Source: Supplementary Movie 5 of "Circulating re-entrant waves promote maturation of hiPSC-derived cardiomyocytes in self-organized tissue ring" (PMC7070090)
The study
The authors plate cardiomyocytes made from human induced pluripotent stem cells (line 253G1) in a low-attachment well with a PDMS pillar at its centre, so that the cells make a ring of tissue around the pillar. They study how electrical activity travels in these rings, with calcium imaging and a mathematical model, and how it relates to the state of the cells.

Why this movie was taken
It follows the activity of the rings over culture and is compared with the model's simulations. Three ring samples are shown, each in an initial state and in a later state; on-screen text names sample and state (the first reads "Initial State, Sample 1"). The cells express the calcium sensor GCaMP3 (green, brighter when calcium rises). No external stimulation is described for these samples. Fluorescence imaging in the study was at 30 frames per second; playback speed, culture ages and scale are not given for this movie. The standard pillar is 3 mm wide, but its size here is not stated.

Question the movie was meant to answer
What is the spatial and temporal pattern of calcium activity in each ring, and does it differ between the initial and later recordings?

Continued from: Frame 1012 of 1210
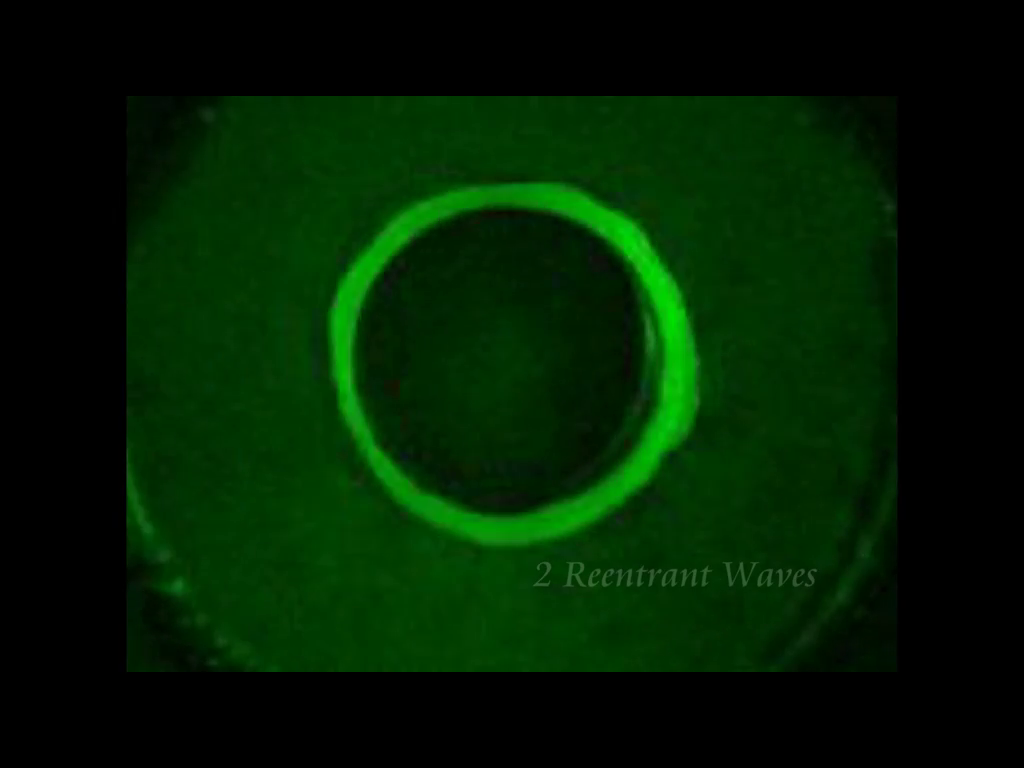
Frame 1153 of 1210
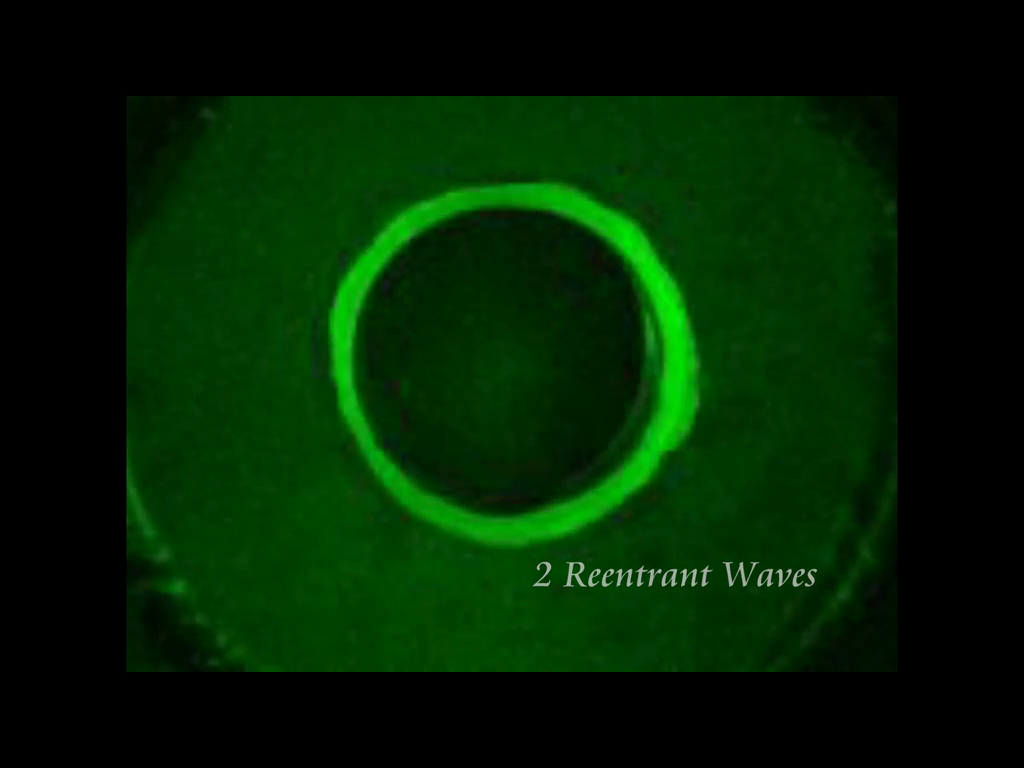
The ring sustains two re-entrant waves. Two opposite arcs of raised GCaMP3 signal chase each other counterclockwise, so any one place brightens about every 10.1 frames while each front needs about 20 frames for a lap, roughly 0.34 and 0.67 seconds if playback is real time. The pattern repeats for about 14 beats with little change and ends with the left and right flanks high together, half a lap apart, as the caption's count of two requires. The right flank's constant lead is thick tissue.

Around a 3 mm pillar each front moves at about 1.6 cm/s, roughly half the speed of Sample 2's single wave. With two waves sharing one path, each runs closer behind the other into less recovered tissue, which should slow conduction. Calcium swings by only about 8 to 16%, because each cell is re-excited before SERCA, the exchanger and the slow sensor have returned to rest.

The beat interval hardly differs from that of the initial sheet, and the outer initial sheet also rotated counterclockwise with two wavelengths, so these waves may descend from it, though the transition is not shown. Across samples, all begin with rapid waves in a loose sheet and end compact with zero, one or two, so compaction alone does not set the number.

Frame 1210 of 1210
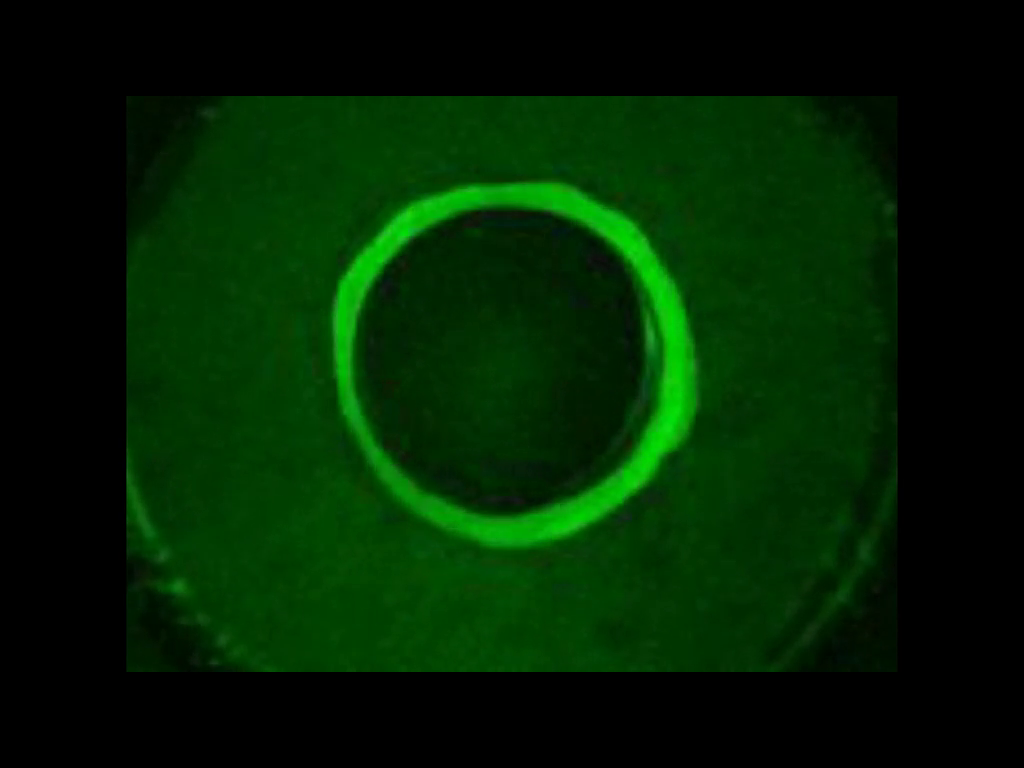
The ring ends with its two waves still circulating counterclockwise. Over these 57 frames each place is re-excited five to six times at the same 10.1-frame interval, and at the end calcium is raised at the upper left and, opposite, at the lower right, with lower arcs between. This excludes slow pacing and confirms the authors' count of two. The right flank stays brightest on average because its tissue is thick; the travelling change rides on that as a few percent.

The band keeps its compact outline without a clear twitch. That so shallow a signal marks full re-excitation shows how little the ring's brightness alone reveals: between passes neither calcium nor GCaMP3 has time to return to rest.

Across samples, rapid waves run in all three loose initial sheets, and the compact rings settle into slow beats, one wave, or two. How each sheet loses or keeps its waves while compacting is never visible.

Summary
Human iPSC-derived cardiomyocytes form rings in which gap junctions pass excitation between cells and GCaMP3 reports the calcium rise that follows. In all three initial states (about frames 94-238, 463-616 and 832-997) the cells form a broad, loose sheet around the pillar, and rapid calcium waves cross it continuously. They recur every 10.4-10.5 frames, nearly three per second if playback is real time, but change the signal by only about 5-8%. In later recordings the cells sit in compact bands against the pillar, presumably pulled in by their own tension.

The later rings differ. Sample 1 has lost its waves and beats as a whole (onsets about frames 269 and 401), roughly 130 frames apart; two fronts probably spread from the upper ring and annihilate toward the bottom and lower left. Sample 2 carries one clockwise wave with a lap of 10.8 frames (628-829). Sample 3 carries two counterclockwise waves on opposite sides, each lapping in about 20 frames (1006-1210).

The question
The movie answers it for these clips. Initially, every sheet shows fast, sustained, spatially complex waves. Sample 1's fronts leave a stationary rotor-like point at the lower left and collide near the top (103-232). Sample 2's circulate clockwise, three wavelengths per circuit near the pillar and about two farther out, with wavebreaks in the lower-left sheet (478-607). Sample 3's emerge beside wavebreaks below the pillar and rotate mainly counterclockwise (832-991). Later activity is simpler: slow whole-ring beats in Sample 1 (253-451), one steady wave in Sample 2 and two in Sample 3, matching the captions' zero, one and two. Culture age, how the first waves began, and how waves were lost or kept are not shown.

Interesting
First, beat interval barely changes where re-entry persists (10.4 to 10.8 frames in Sample 2, 10.4 to 10.1 in Sample 3), while wave number, path and speed do. If the pillar is 3 mm wide, fronts move at about 0.7-0.8 cm/s in the initial sheets, 3 cm/s as one later wave and 1.6 cm/s as two. Recovery time may set the interval; simultaneous voltage imaging during compaction, with drugs that shorten or prolong refractoriness, would test this.

Second, Samples 2 and 3 keep the direction of rotation seen in their initial sheets, which suggests the later waves descend from early ones trapped around the pillar, while Sample 1's rotor-driven fronts collided and none survived. Confidence is low, from three rings and unseen transitions. Continuous imaging through compaction, or ending all waves before it, would decide.

Third, Samples 2 and 3 never return to a common calcium rest, so re-entry may keep cells partly calcium-loaded. Confidence is low to moderate, because slow GCaMP3 unbinding also blurs recovery. Ratiometric calcium imaging before and after a pulse that terminates the wave would show true resting calcium.

